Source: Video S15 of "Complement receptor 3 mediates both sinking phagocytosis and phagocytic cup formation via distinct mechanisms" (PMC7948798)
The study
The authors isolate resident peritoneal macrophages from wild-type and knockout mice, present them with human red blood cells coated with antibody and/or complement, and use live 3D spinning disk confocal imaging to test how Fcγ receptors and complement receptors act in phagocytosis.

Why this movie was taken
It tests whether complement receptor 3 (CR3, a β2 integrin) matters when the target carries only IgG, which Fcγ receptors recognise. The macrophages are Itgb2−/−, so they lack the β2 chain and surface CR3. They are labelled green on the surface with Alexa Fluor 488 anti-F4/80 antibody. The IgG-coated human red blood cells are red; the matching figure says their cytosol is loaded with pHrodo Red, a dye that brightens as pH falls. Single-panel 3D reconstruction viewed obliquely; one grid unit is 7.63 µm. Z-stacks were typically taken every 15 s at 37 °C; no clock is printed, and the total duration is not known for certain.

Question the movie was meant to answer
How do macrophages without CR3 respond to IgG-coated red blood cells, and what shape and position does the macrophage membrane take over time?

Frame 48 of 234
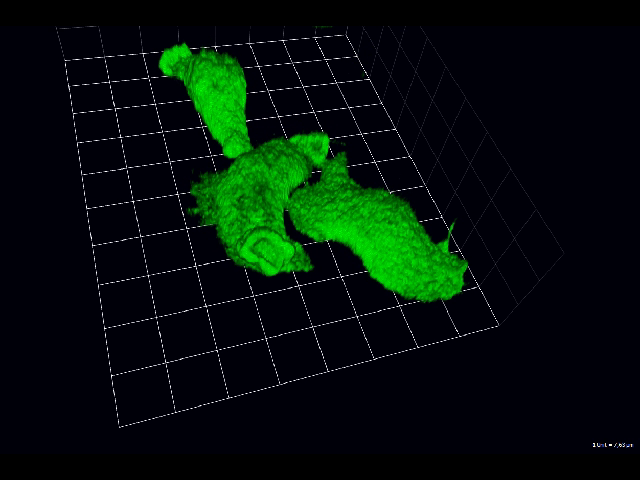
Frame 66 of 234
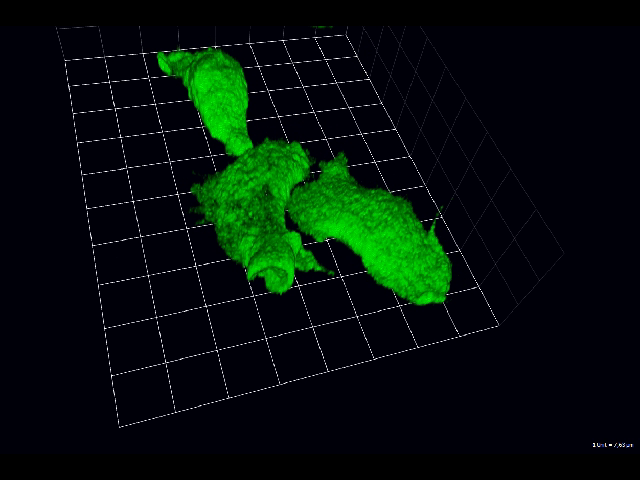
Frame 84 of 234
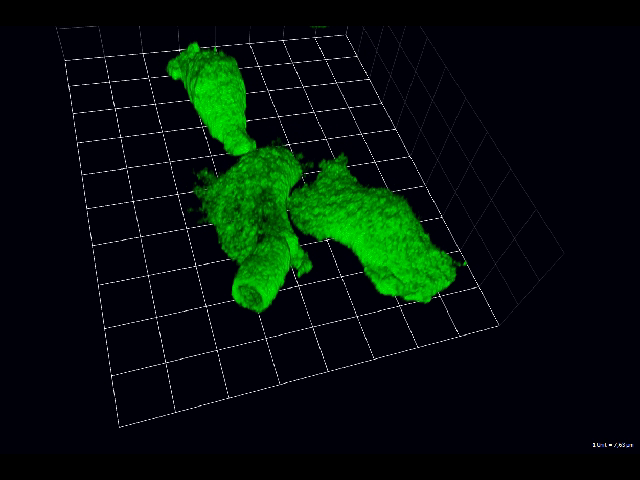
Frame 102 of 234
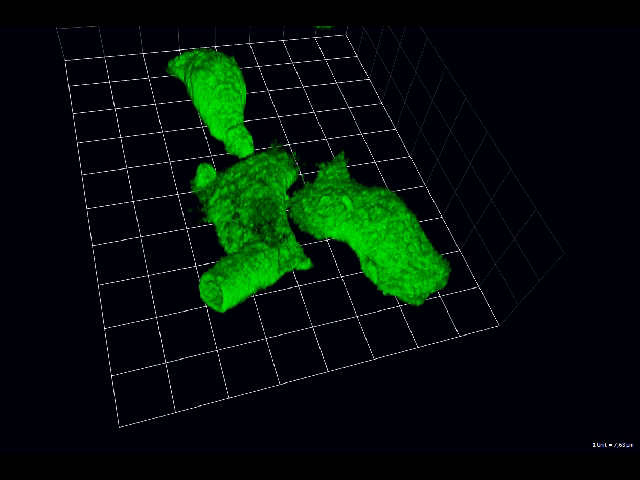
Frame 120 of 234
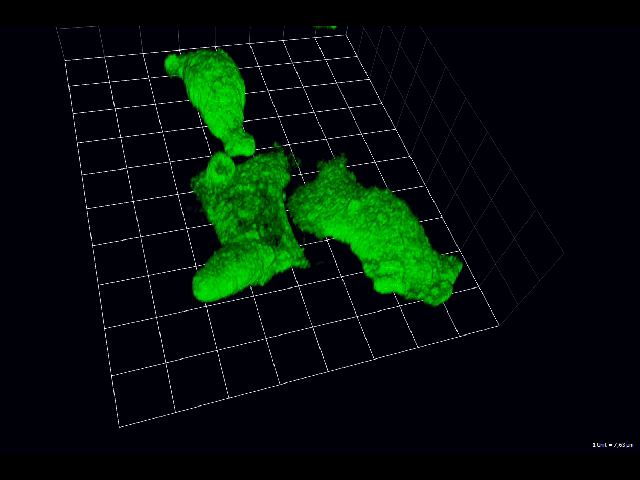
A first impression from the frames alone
A cup with no visible target lengthens into an open tube of nearly constant calibre. The frames show a crease become a ring (40-54), then a wall that lengthens to about 15 µm while staying about 6-7 µm wide, with a mouth that stays open from about frame 48 to 114. Circular ruffles and macropinocytic cups usually stay short relative to their width and then close or collapse, so a tube about twice as long as wide is unusual. Inference: a rim signalling domain may extend without converging, setting its own calibre. Loss of β2 integrin might favour this, but there is no control here. No red cell is visible, and a target channel that is not displayed would change the reading.

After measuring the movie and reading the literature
Hidden red cell fills the "empty" tube
The long tube that a mouse immune cell lacking complement receptor 3 seems to grow around nothing is wrapped around an antibody-coated red blood cell that the video does not display, and the paper already reports and measures these long cups.

What could not be tested comes first: the raw red stacks, a second Itgb2-/- movie, targetless controls and signalling reporters were unavailable. I can therefore say what the tube holds, but not why it is long.

The shape change is real. In one macrophage a crease rounds into a ring and extends into a cylinder whose mouth closes by frame 123, and the same cell later makes a second tube. Each timepoint fills six file frames, so the first takes about three minutes. On the floor grid it grows from about 3.5 to 15 µm, slowing towards the end. Its rendered width, 7.3-9.6 µm, is larger than the first reader stated and scatters. In the authors' confocal section it is only about 4.7 µm wide and 10.5 µm long at 435 s, against 13.8 µm in my measurement of the matching frame, so the oblique rendering probably inflates both.

The cup is not empty. No red is drawn in the scene, while the same pixel test finds thousands of red pixels in four other movies; the caption describes only green macrophages, from dual-channel stacks. Figure 10C shows the same field with red: 2 of 2 tubes contain a red cell, tube 1 in one still and tube 2 in two side views. The identity of the field holds up: panels at 465, 525 and 615 s match frames 111, 135 and 171, with the right intervals. The target before about frame 99 is inferred. This meets the reader's own refutation criterion, and the self-organised targetless rim is not supported.

The knockout effect is the authors' result. Cups were longer in 56 Itgb2-/- than in 62 wild-type cells and ingestion was modestly slower, yet uptake efficiency of IgG targets did not differ. The length ranges overlap, so this one cell cannot prove the link. The 2 wild-type IgG movies I opened show short cups, and Syk-deficient cells show none in sampled frames. The authors suggest that CR3 coordinates squeezing and closure and draw the elongated cup with its red cell in Figure 12A; that mechanism remains untested.

A commentary highlights this very video. Tubular phagosomes on Candida hyphae, with a CR3-dependent actin cuff, are related but involve a rigid target. Nothing new remains beyond the practical warning that S15 hides its targets.

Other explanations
1) Targetless macropinocytic cup or ruffle that sets its own calibre. For: green-only rendering looks hollow. Against: red inside 2 of 2 tubes. About 1%; only the first minutes (f40-98) lack a target image.
2) Rendering artefact. For: rendered width and length exceed the section values. Against: the tube exists in confocal and YZ sections. Existence <1%; inflated size likely.
3) Ordinary cup variation unrelated to CR3. For: one cell here, and WT and KO length ranges overlap in Fig 10F. Against: 56 vs 62 cells differ; 2 of 2 WT IgG movies opened have short cups. About 10%.
4) Target softness alone. For: the authors restrict the claim to highly deformable particles. Against: WT cells deform the same targets only modestly. May be needed, not sufficient; rigid targets were not tested in what I read.
5) Loss of another β2 integrin rather than CR3. For: Itgb2 deletion removes the shared β2 chain. Against: the authors could not detect CR4 in these cells. Not tested by an Itgam knockout in the passages read.

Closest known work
Nearest: PMC7948798 (opened; source): same cell and tube with its target, and the population measured. Nothing is left as new except that the movie omits the red channel.
PMC8191298 (opened; commentary): describes the elongated cylindrical cups and recommends Video S15.
PMC5897098 (opened, passages): open tubular phagosomes on Candida hyphae with a CR3-dependent actin cuff at the neck; differs in a rigid target and in CR3 being present.
Abstracts only, not opened: PMC13142426, PMC6425032 (myosin 1e/f and Fc-receptor cups), PMC12869388 (model of soft targets).

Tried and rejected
Faint red target in S15 by gain 6 and pixel threshold: none in the scene, with positive controls in other movies. Taking that as proof of no target: rejected by Fig 10C. 'Nearly linear growth': dropped after the increments. First frame match to the figure (f105/129/165): replaced by f111/135/171. Core-volume check: inconclusive. Widths deeper along the tube merged with the cell body or hit the search limit. A length curve for tube 2 was not completed. Similar tubes in S1, S6, S7, S13, S14: none in sampled frames.

